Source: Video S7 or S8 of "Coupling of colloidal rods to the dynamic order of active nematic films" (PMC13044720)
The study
The authors place micrometre-scale magnetic rods in the water close to an active nematic film and track them to study the film's flows and forces. The film is a cell-free, dense layer of microtubule bundles at an oil-water interface, driven by kinesin motors and ATP. The local average direction of the bundles is called the director.

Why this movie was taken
It is one of several trials in which a magnetic field turned the rod away from the director. The field was removed before the movie starts. The rod lies about 5 µm above the film; rods are 10 to 30 µm long, but this rod's length and type (nickel or superparamagnetic) are not stated. Single grey panel, with contrast enhanced to show the film's texture; probably bright-field, as in the related figure. The rod is near the centre in the first and last frames, so the view may follow it. Acquired at 2 frames per second for either candidate. No clock or scale bar.

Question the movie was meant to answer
What does the rod's orientation do relative to the local director once the field is off?

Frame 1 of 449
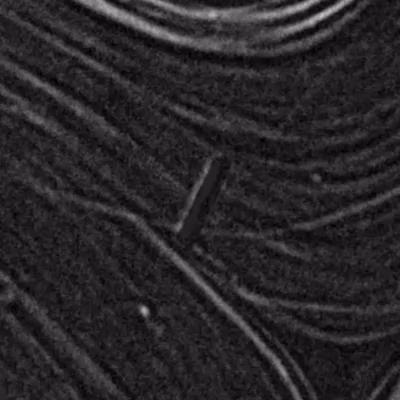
The film is a two-dimensional active nematic. Kinesin motors, probably clustered as in the standard version of this system, hydrolyse ATP and slide antiparallel microtubules past one another, so the bundles extend. In such films, extension makes aligned bundles unstable to bending; they buckle, creating and later annihilating +1/2 and −1/2 defects and driving continual flow. The rod is a passive probe: about 5 µm above the film, it should feel the film mainly through the intervening water, although closer contact cannot be judged from this view. With the field off, the experiment asks whether the film's flow and anisotropic stresses turn the rod back toward the director, or leave it where the magnet put it.

The rod now starts far out of alignment. Bundles beside it descend obliquely, one prominent bundle passing just beyond its lower end, while the rod stands roughly perpendicular to them. The surrounding director is already bent: the bundles sweep into broad arcs on the far side of the rod and curve most strongly in the bright set above it, as expected of a film under extensile stress. Bundles also diverge below and beyond the rod, but I cannot confidently place a defect there. One frame cannot show flow or rotation, and the local director may itself turn, so the angle between rod and bundles is the quantity to follow.

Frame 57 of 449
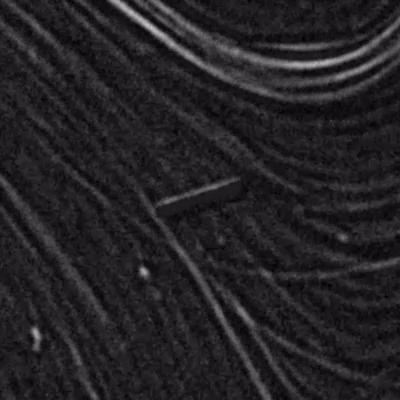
The active film is turning as a whole, carrying its director along, and the rod rotates the same way (clockwise), further than the bundles. From frame 1 to 57 (28 s) the rod turns by nearly 50°. More than half of that comes in the first 2 s, about 12° in the first half-second and less in each that follows. The rod then nearly stalls from about 6 to 12 s before turning steadily at just under 1° per second. It crosses perpendicular during the early jump, but still lies roughly 60–75° from the director, partly because the adjacent bundles have steepened by about 11°.

The flow explains the slow phase well: relative to the rod, a particle on one flank drifts up and one on the other drifts down, a clockwise shear that probably rotates rod and bundles together. Meanwhile the curved bright bundles advance toward the rod and bend more tightly, as extensile sliding would produce.

The early jump is not flow, which would turn the rod by less than 1° per second here. Nor does a simple torque toward the director fit: the rod starts just beyond perpendicular, where such a torque would turn it the other way. The rapid decay looks like something relaxing, perhaps residual magnetic torque or stress stored in the film or a rod contact, but this movie cannot say which.

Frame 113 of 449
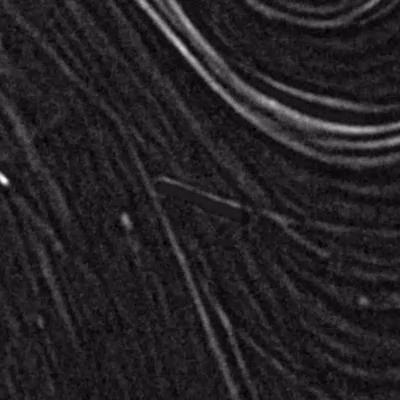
The film's shear keeps turning the rod, but for part of this interval the rod outruns the flow I can measure. Over these 28 s it rotates a further 38° or so clockwise, while the bundles beside it steepen by about 10–15°. The turning speeds up from just under 1° per second to about 2° per second near frames 90–100, then drops back below 1°. The gap closes to roughly 45–50° from the bundle at its trailing end and 25–30° from those above it.

Nearby film and particles move up on one flank and down on the other, a gradient that should turn the rod about 1° per second, or some 28° in all. The excess of about 10° arises while the gap falls from about 65° to 45°, near the angle where a torque toward the director should be strongest. That is suggestive, but steeper shear close to the rod could do the same.

At frames 91 and 105 the brightest outer particle jumps up by about a third of a rod length, and thin strands crossing the bundles change place, including one that now appears at the rod's lower tip. The rod, nearer particle and most bundles barely step, so these objects probably lie off the film plane and were shifted by a focus or stage adjustment. They are poor tracers and poor evidence of contact.

The arcs advance without clearly tightening, so transport by the flow explains them better here than renewed buckling.

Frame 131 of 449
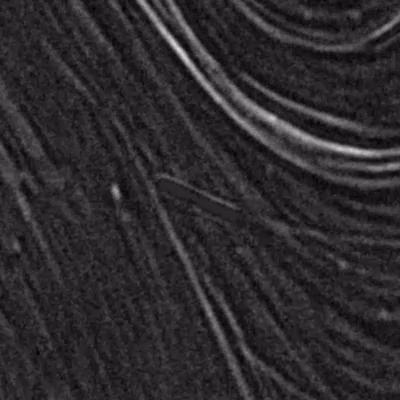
The film is still closing the angle between rod and director, but more slowly. In 9 s the rod turns only about 5° clockwise, roughly half or less of its previous average rate. The bundle at its trailing end stops steepening, if anything tilting back 2–3°, so the gap there falls to about 43°. The bundles above remain about 30° away, so "the director" varies even across one rod length.

The shear has not stopped: particles on one flank still stream up, fastest farther out, and one on the other flank still drifts down. But the flanks also move apart sideways while the arcs press down toward the rod. Such stretching would turn both rod and bundles back, opposing the clockwise shear. With few tracers this is only a rough balance, but it could explain the slowing without elastic resistance.

The thin bundle at the rod's lower tip fades with no visible jolt to the rod, giving no support for a strong contact torque.

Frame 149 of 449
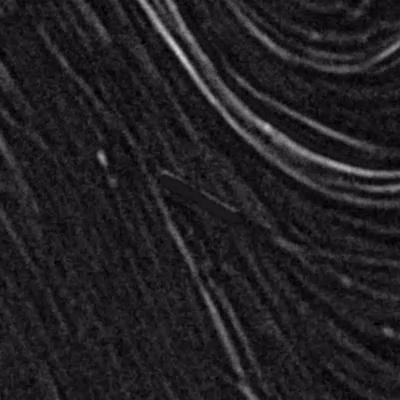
The film keeps turning the rod toward the director, at about the slowed rate of the previous 9 s. The rod rotates another 5–7° clockwise with no jump, while the bundle at its trailing end holds its orientation within about 2°. That gap falls to roughly 37°, and the gap to the bundles above to about 25°.

The flow again seems sufficient. One flank particle streams up and outward while those on the other flank drift down and slightly outward, so shear and sideways stretching persist together. A thin rod in the gradient I estimate from these tracers should turn about 6–7°, whereas a line as steep as the trailing bundle should barely turn, because shear and stretch nearly cancel there. Both match, strengthening the balance proposed at frame 131, although few tracers and one unmeasured gradient mean a weak elastic torque could hide within the error.

The shallow part of the bright arcs also descends and tilts clockwise by roughly 4°, so this part of the director is rotating as well.

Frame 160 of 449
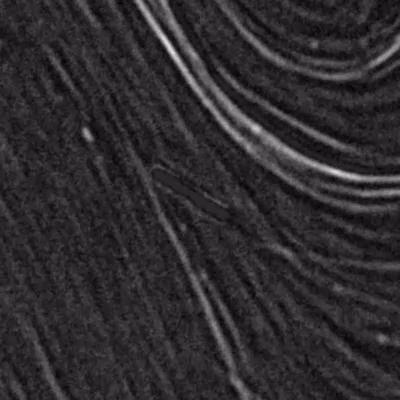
The film is still bringing the rod toward the director at roughly the same slow rate, with no new behaviour. In 5.5 s the rod turns about 2–4° clockwise, while the bundle at its trailing end keeps its orientation within about 1°. That gap is now about 34°, and the gap to the bundles above is just over 20°.

The driving flow persists. Relative to the rod, the particle on one flank streams up, those on the far flank drift down, and the two sides still separate slightly. The gradient I estimate from these few tracers would turn a thin rod about 4–5° and the trailing bundle hardly at all. The rod therefore turns no faster than the flow predicts, so an extra aligning torque is not needed, though an error of a few degrees cannot exclude a weak one.

The rod's trailing end also keeps its distance from that bundle, so the film probably carries both along together.

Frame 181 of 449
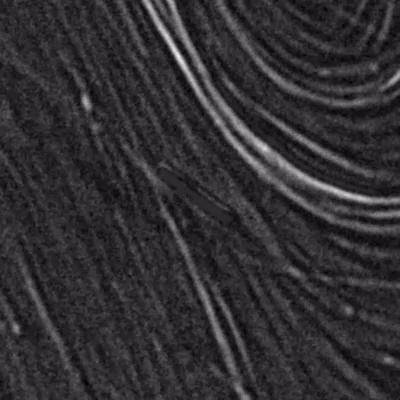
The film keeps turning the rod slowly toward the director, and the bundle at the rod's trailing end now bends locally. In 10.5 s the rod rotates about 4–6° clockwise without a jump. The gap to the steep part of that bundle falls to roughly 30°, and to the bundles above to about 20°.

Shear persists: particles on one flank stream up, fastest farthest out, while the bright arcs and the particles beyond the rod descend. The rod turns no faster than this gradient suggests, so flow still suffices.

The bend is new. Beside the rod's trailing end, a short stretch of the formerly straight bundle tilts about 15° toward the rod's own orientation, while the part below stays steep. Local flow or buckling could do this, but its position at the rod's end also suggests the rod disturbs the film, through the water or by contact. That reopens the coupling I found no support for at frame 131, although a second overlapping bundle could look similar.

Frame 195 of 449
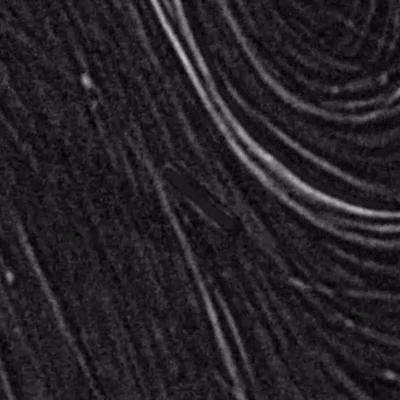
The film keeps turning the rod toward the director, while the bend beside the rod's trailing end straightens. In 7 s the rod rotates about 4–5° clockwise, perhaps a little faster than before but smoothly. Its gap falls to about 27° from the steep part of the trailing bundle, and to roughly 15° from the bundles on its other side.

The short tilted stretch steepens by about 10° and nearly rejoins the line of the bundle, although the rod's end stays close by. A bend held by rod contact should have persisted, so this weakens the coupling I raised at frame 181. Local shear, bundle tension or the separation of two overlapping bundles could each remove it.

The large-scale shear continues: particles on one flank stream up, fastest farthest out, while the arcs and particles on the other side descend. My rough gradient predicts about 4–5° of rod rotation, so flow still suffices, within an error that could hide a weak elastic torque.

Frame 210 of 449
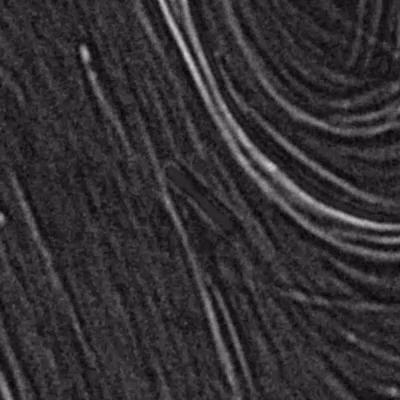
The film keeps turning the rod slowly toward the director, still at a pace its flow can explain. In 7.5 s the rod rotates about 3–4° clockwise without a jump, while the bundle at its trailing end barely changes orientation. That gap falls to roughly 25°, while the gap to the bundles on the rod's other side stays near 15°, within measurement error.

The parallel bundles on the upward-moving flank are shearing past one another nearly along their own length. The outer particle and the upper end of the bundle near it rise about twice as far as the particle closer to the rod, while the arcs and particles beyond the rod descend. A gradient estimated from these few tracers, including some sideways stretching, predicts about 4–5° for the rod and almost none for the trailing bundle.

The bundle behind the nearer flank particle becomes clearer, probably through bundling or a focus change, and it lines up with the particle as if carrying it. The trailing bundle develops no clear new bend, so evidence for rod–film contact remains weak.

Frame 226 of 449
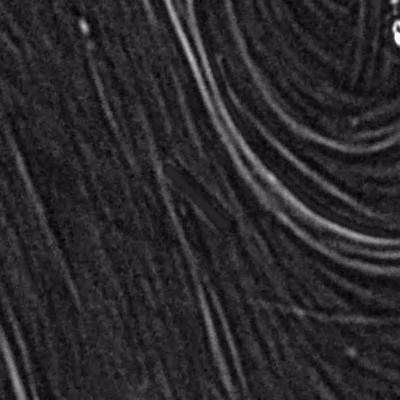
The film keeps shearing around the rod, but the rod now barely turns. Over these 8 s its orientation changes by no more than about 2°, within my measurement error, and the trailing bundle steepens by perhaps 1°. The gap there therefore stays in the mid-to-high 20s of degrees, with alignment still incomplete.

The motors have not stopped driving flow. On one flank the nearer particle rises and the outer bundle rises about twice as far, while the arcs and spots on the other side descend. My coarse gradient would predict about 4° of rod rotation, slightly more than I see. Much of that shear lies between bundles well away from the rod, so the local gradient may be weaker, or sideways stretching may nearly cancel it. Drag from film contact is another possibility, but the trailing bundle shows no new bend. One short interval cannot separate these explanations, though it gives no sign of a strong torque pulling the rod onto the director.

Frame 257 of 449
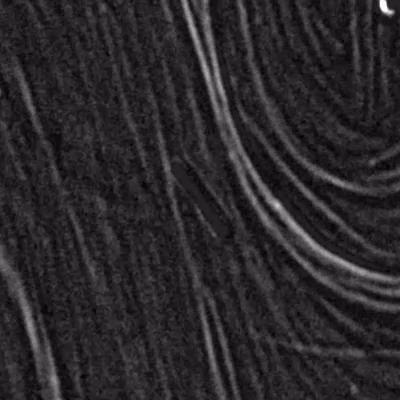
The film turns the rod again, so the pause at frame 226 was either brief or within measurement error. Over 15.5 s the rod rotates about 8° clockwise with no obvious jump. This time the film's bundles turn too: the trailing bundle steepens by about 4–6°, and the descending leg of the bright arcs by about 4°. The gap to the trailing bundle therefore narrows only to the low 20s of degrees.

Sliding along the bundles continues, with the outer bundle rising while the arcs and the spot beyond the rod descend. The sideways separation seen earlier is no longer clear. The trailing bundle now pivots, its upper part swinging one way and its lower part the other, so rotation is no longer cancelled in steep bundles. The gradient in the film around the rod predicts about 8–9°, matching what it does. Flow still suffices, and sustained drag from film contact looks less likely, although a weak elastic torque remains possible.

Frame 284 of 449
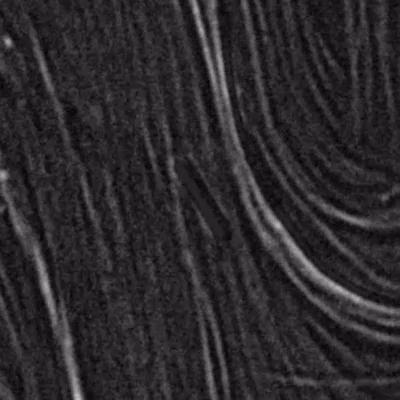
The film keeps turning the rod toward the director, now with a gentle squeeze across the bundles as well as shear along them. In 13.5 s the rod rotates about 4–7° clockwise, smoothly and more slowly than before. The upper and lower parts of the trailing bundle steepen by about 4°, but the stretch beside and below the rod's lower half does not. The gap is thus about 20° near the rod's trailing end and nearer 15° just below.

The outer flank particle rises faster than the nearer bundle, while the arcs and their bright spot descend. The rising bundles also shift inward, reversing the sideways stretching inferred at frames 131–210. Squeezing should steepen both rod and bundles: my coarse gradient predicts 4–8° for the rod and 2–3° for steep bundles. The arc beside the rod also steepens.

Flow still suffices. The trailing bundle's shallow bend could be slight buckling or uneven flow; it lies below the rod's trailing end, so it is poor evidence for contact there.

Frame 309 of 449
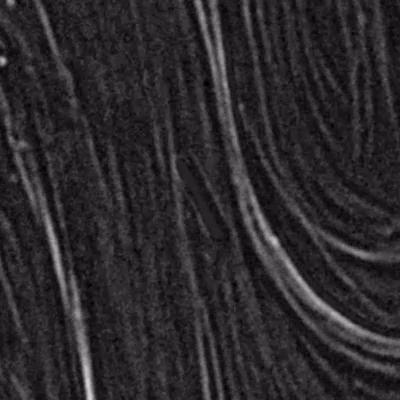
The film still turns the rod clockwise, but it now steepens the neighbouring bundles almost as fast, so alignment has nearly stopped improving. In 12.5 s the rod rotates about 4°, smoothly. The trailing bundle steepens by roughly 1–3°, leaving a gap of about 16° beside the rod and 10° just below. Averaged over the bundles around the rod, the gap stays near 10°, as at the start of the interval. The bright arc on the other side also steepens by about 5° and lies within perhaps 5–10° of the rod, so "aligned" depends on which neighbouring bundles define the director.

Motor-driven flow explains this. Flank particles rise, again faster farther out, while the outer bundle shifts inward and the bright spot on the arc descends. This shear plus squeeze predicts roughly 3–6° for the rod and 1–2° for steep bundles. The arc's base descends about twice as far as that spot, so the bend is being drawn out lengthwise, probably by extensile sliding and flow. The rod turns no faster than predicted, giving no sign of a separate aligning torque.

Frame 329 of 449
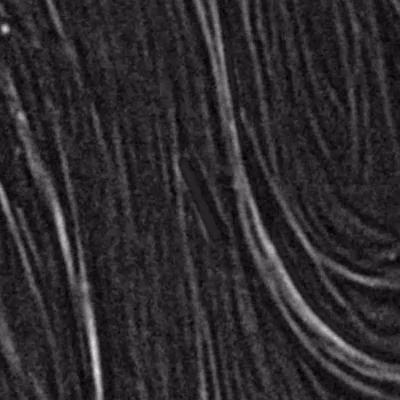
The film turns rod and director together here, without clearly narrowing the gap. Its flow turns the rod about 3–4° clockwise over these 10 s, smoothly, while the trailing bundle steepens by about 2–3°. The rod lies roughly 15° from that bundle beside it and about 7–10° from the stretch below; averaged over the surrounding bundles, the gap stays near 10°. The arc on the other side steepens at least as much as the rod and runs within a few degrees of it. Thin lines hugging the rod turn with it, but they may be optical fringes, so I do not count them as director.

Shear plus squeeze persists. Particles on the outer flank rise and the outer bundle shifts inward; the arc's base descends about four times as far as its bright spot, so the bend keeps lengthening. My rough gradient predicts about 3° for the rod, so flow still suffices.

The outer bundle also develops a shallow kink as it rises, perhaps early buckling or uneven flow.

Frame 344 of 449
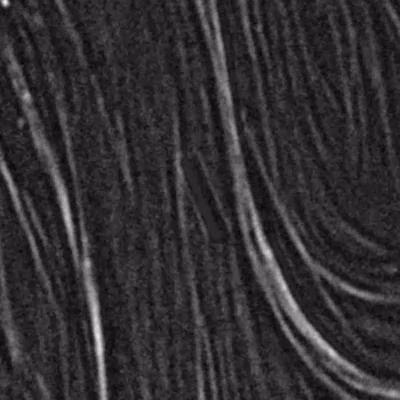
The film's flow now turns rod and director almost together, so alignment improves by a degree or two at most. In 7.5 s the rod rotates about 1–3° clockwise, while the trailing bundle steepens by about 1°. The gap remains near 15° beside the rod and about 10° just below; the arc on the other side also steepens by about 2°.

Motor-driven shear has not weakened: outer particles and bundles still rise and shift inward, while the arc's bright spot descends and its base descends about three times as far. The bend therefore keeps lengthening. As the rod nears the flow direction, the same shear has less turning leverage; my rough gradient predicts 2–3° for the rod and under 1° for steep bundles. This slowing needs neither contact nor a separate elastic torque.

The kink in the outer bundle spreads into a gentler curve as it rises, which weakens my buckling suggestion at frame 329; uneven flow or tension along the bundle fits better.

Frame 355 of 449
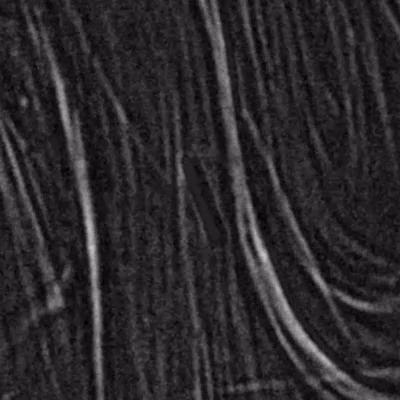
The film keeps turning the rod and its neighbouring bundles nearly together: over these 5.5 s the rod rotates about 2° clockwise and the trailing bundle steepens by 1–2°. The gap stays near 14° beside the rod, unchanged within error.

The outer flank changes far more, and unevenly. For about 4.5 s its bundles creep upward; then, in a single half-second step, they shift by about a third of a rod length, several times as far as before. The two converging bundles now run together up to just above the rod's level instead of joining below it. In the same step a ragged aggregate appears among them, and a thin, nearly straight strand appears below the rod, lying across the bundles.

A burst of motor-driven sliding along the outer bundles is possible. Skipped recording time alone does not fit: it should carry the whole film forward, yet the thick bundle and its bright spot on the far side do not advance, and the fork of an inner arc shifts sideways, against its usual creep. A focus or stage adjustment that brought other depths into view probably contributes, perhaps with a short gap. I would take no speed from this step. The rod shows no matching kick, which gives no sign of strong contact or a separate aligning torque.

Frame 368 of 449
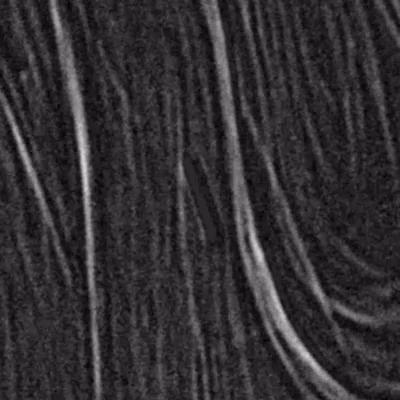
The film turns the rod and its neighbours together: over these 6.5 labelled seconds the rod rotates only about 1–2° clockwise, and the trailing bundle steepens by about 1°. The gap beside the rod therefore stays near 14°.

Squeezing across the bundles is clearest on the outer flank. Two bundles of one nearly parallel pair draw together gradually as they rise, and end as one brighter strand. A second pair becomes single only across an abrupt last step, so a change of focus could mimic that merger. Flow probably presses the bundles together, perhaps helped by depletion attraction and motor cross-links, as in standard versions of this film. Across the rod, the arc's legs steepen slightly and its base descends.

In the last step the flank particle moves about four times its usual distance. The crosswise strand below the rod, which had barely moved or turned since frame 355, shifts up by nearly half a rod length and tips back counterclockwise, while the ragged aggregate, which neighbouring bundles had been sliding past, vanishes. The rod shows no kick. Skipped time could add to this step but would not by itself lift and tip the strand this way, so strand and aggregate probably lie outside the film and were shifted by a focus or stage adjustment.

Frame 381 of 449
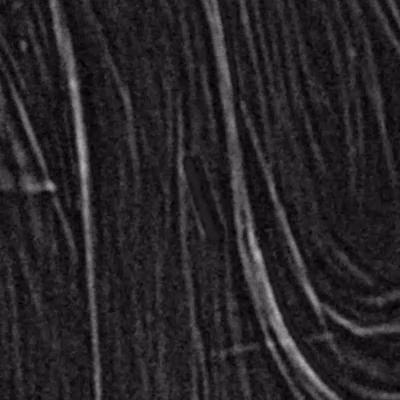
The film now carries rod and neighbouring bundles almost unchanged: over these 6.5 s the rod turns clockwise by no more than about 2°, and the gap to the trailing bundle stays near 14°. The shear continues, with the flank particle rising steadily while the arcs descend beyond the rod.

The thin straight strand lying across the bundles below the rod is now sharp in its new, higher position. It may be a stray fibre or another slender object near the film rather than in it, because it was displaced without the bundles. It now descends and rotates clockwise by about 6–9° in 6 s, close to the rod's own average rate during frames 57–113, when it too lay well across the flow. This supports shear's strong dependence on orientation, though the strand's height and local gradient may differ from the rod's.

Beyond the rod, two arc strands zip into one, while the arc's base sharpens into a corner. Extensile buckling is plausible; uneven flow could also fold it.

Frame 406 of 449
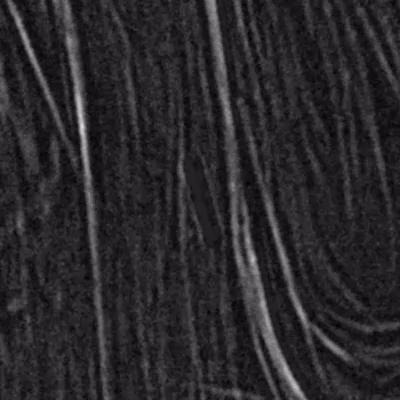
The film is at the point where its shear can hardly turn the rod: over 12.5 s the rod rotates about 2° clockwise and the trailing bundle steepens by 2–3°, so the gap stays near 14–15° beside the rod and about 10° from the average of the surrounding bundles.

The slender strand below the rod gives a useful comparison. As it is carried down, it passes through perpendicular and turns about 18° clockwise, many times as far as the rod. A simple shear fast enough to turn the strand that much would turn a thin rod this close to the flow direction only 1–2°; slight squeezing could supply the rest. This supports flow rather than a separate director torque, assuming similar gradients at both places, which is uncertain if the strand lies outside the film.

On the outer flank, a thin strand rises and its lower end joins the thick bundle, while a ragged aggregate is drawn out along the flow. Beyond the rod, the arc's base keeps descending and its leg steepens. The sharp corner from frame 381 loses its clear crosswise limb, which weakens my buckling suggestion there.

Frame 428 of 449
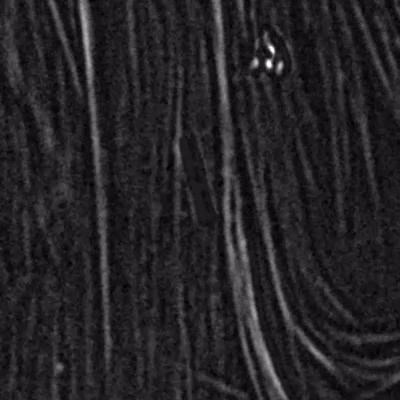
The film turns its bundles at least as fast as the rod, so alignment stalls just short of parallel. Over these 11 s the rod turns clockwise by 1° at most, while the trailing bundle steepens by up to 2° and the arc's leg beside the rod by about 4°. The gap stays near 14° beside the trailing bundle and about 11° on average.

Flow has not stopped. The slender strand below turns another 12–15° or so while the rod hardly moves, again as expected if shear turns crosswise objects far more than nearly aligned ones. On the outer flank, the thick bundle rises and shifts inward, bringing its tapered lower end into view. The thin strand beside it rises too and steepens by about 5°, which fits continued squeezing.

A refractile clump enters on the opposite flank and descends, seemingly faster than the bundle ends near it. It may sit above the film, so I would not use it as a film tracer; bundles around it show no clear distortion. Nothing here points to a separate aligning torque.

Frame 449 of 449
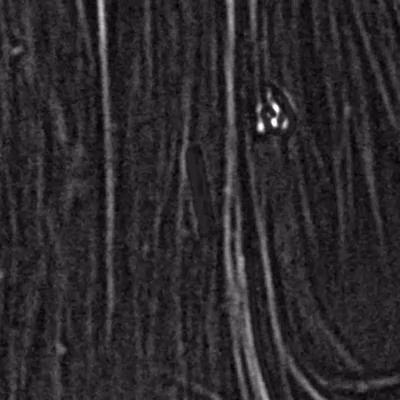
The film ends by turning rod and director together, so alignment stays just short of parallel. Over the last 10.5 s the rod rotates about 2–4° clockwise, and the thick bundle on the arc side and the outer bundle steepen by a similar amount. The gap to the thick bundle is roughly 10–15°. The thin bundle at the rod's upper tip leans a few degrees past vertical, and its gap is about 14°.

Flow continues: relative to the rod, the outer bundle's end rises and shifts inward while the clump and arc base descend steadily. The thin bundle keeps a slight kink at the rod's tip, perhaps local flow, contact or a fringe; the rod shows no matching kick.

So, with the field off, the rod lost most of its misalignment, but the gap to the surrounding bundles has held near 10° since about frame 280, while rod and director each turned a further 20° or so. Shear and squeezing account for most of the turning. They do not explain the early jump, and the coarse flow falls short of the rod's fastest turning at about 35–50 s, so an elastic contribution cannot be excluded. This single trial never shows the rod settling exactly on a steady director.

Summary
Kinesin motors use ATP to slide antiparallel microtubules, so bundles extend, bend and drive flow. The rod rests just above this film and is turned by it. At 0 s it stood roughly across bundles that swept past it into broad arcs. It turned clockwise about 27° in the first 2 s, unexplained, nearly stalled at 6–12 s, then turned smoothly, fastest (about 2° per second) at 45–50 s. Measured against the average of the bundles around it, the gap was about 67° by frame 57 (28 s), 41° by frame 113 (56 s), 28° by frame 160 (80 s) and 15° by frame 210 (105 s).

Throughout, bundles and particles rose on one flank and descended on the other. Sideways stretching at times opposed the turning before about 105 s; squeezing from about 130–140 s helped steepen rod and bundles. From about 140 s the gap held near 10° while rod and director each turned a further 20° or so. By 224 s the bent region had been drawn into nearly parallel bundles. Overall the rod turned about 145° and the neighbouring bundles about 50°. Abrupt steps at frames 91, 105, 354 and 368 move some objects but not the rod. Refocusing or stage adjustment is likely, perhaps with skipped time, so late timings are approximate.

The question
With the field off, the rod turns toward the local director and nearly aligns, but is not seen to settle on it. Frames 1, 57 and 113 show it crossing perpendicular and closing in; frames 160 and 257 show slower closure; frames 284 to 449 show it holding about 10° short of the average director, and about 14° short of the thin bundle at its tip from frame 344, while both still turn.

The movie answers partly. The reorientation is clear; its cause is not. Shear and squeezing explain most of the turning after the early jump, but not all of the fastest phase. At the start the rod lay just beyond perpendicular and took the longer way round, which a purely aligning torque would not favour. But the director was bent, tracers were few, and an elastic torque could hide within the errors.

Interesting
1. *Early jump (0–2 s).* The rod turned about 27°, most of it in the first second, without a matching burst of flow and away from its nearest alignment. Residual magnetic torque, or stress stored in the film while the rod was held, could cause it. The turn is certain, its cause unknown. Record the field during switch-off, vary the holding time, and repeat over a film without ATP.

2. *The rod outruns the flow, then stalls (35–50 s, and after 140 s).* The surrounding flow predicts about 1° per second, but the rod reached 2° as the gap fell from 65° to 45°, where an aligning torque should be strongest. Later it stayed 10° off for over 80 s, which argues against a strong torque. Steeper shear near the rod could explain the fast phase. I am moderately confident of the excess, not of its cause. Map flow close to the rod with dense tracers and vary its height above the film.

3. *A slender strand crosses the flow (frames 381–406).* It turned about 18° while the rod turned about 2°, as shear predicts for crosswise versus nearly aligned objects. But it was lifted and tipped back at frame 368 without the bundles, so it probably lies outside the film. Confidence is low to moderate. Add passive, non-magnetic rods at several angles and known heights.

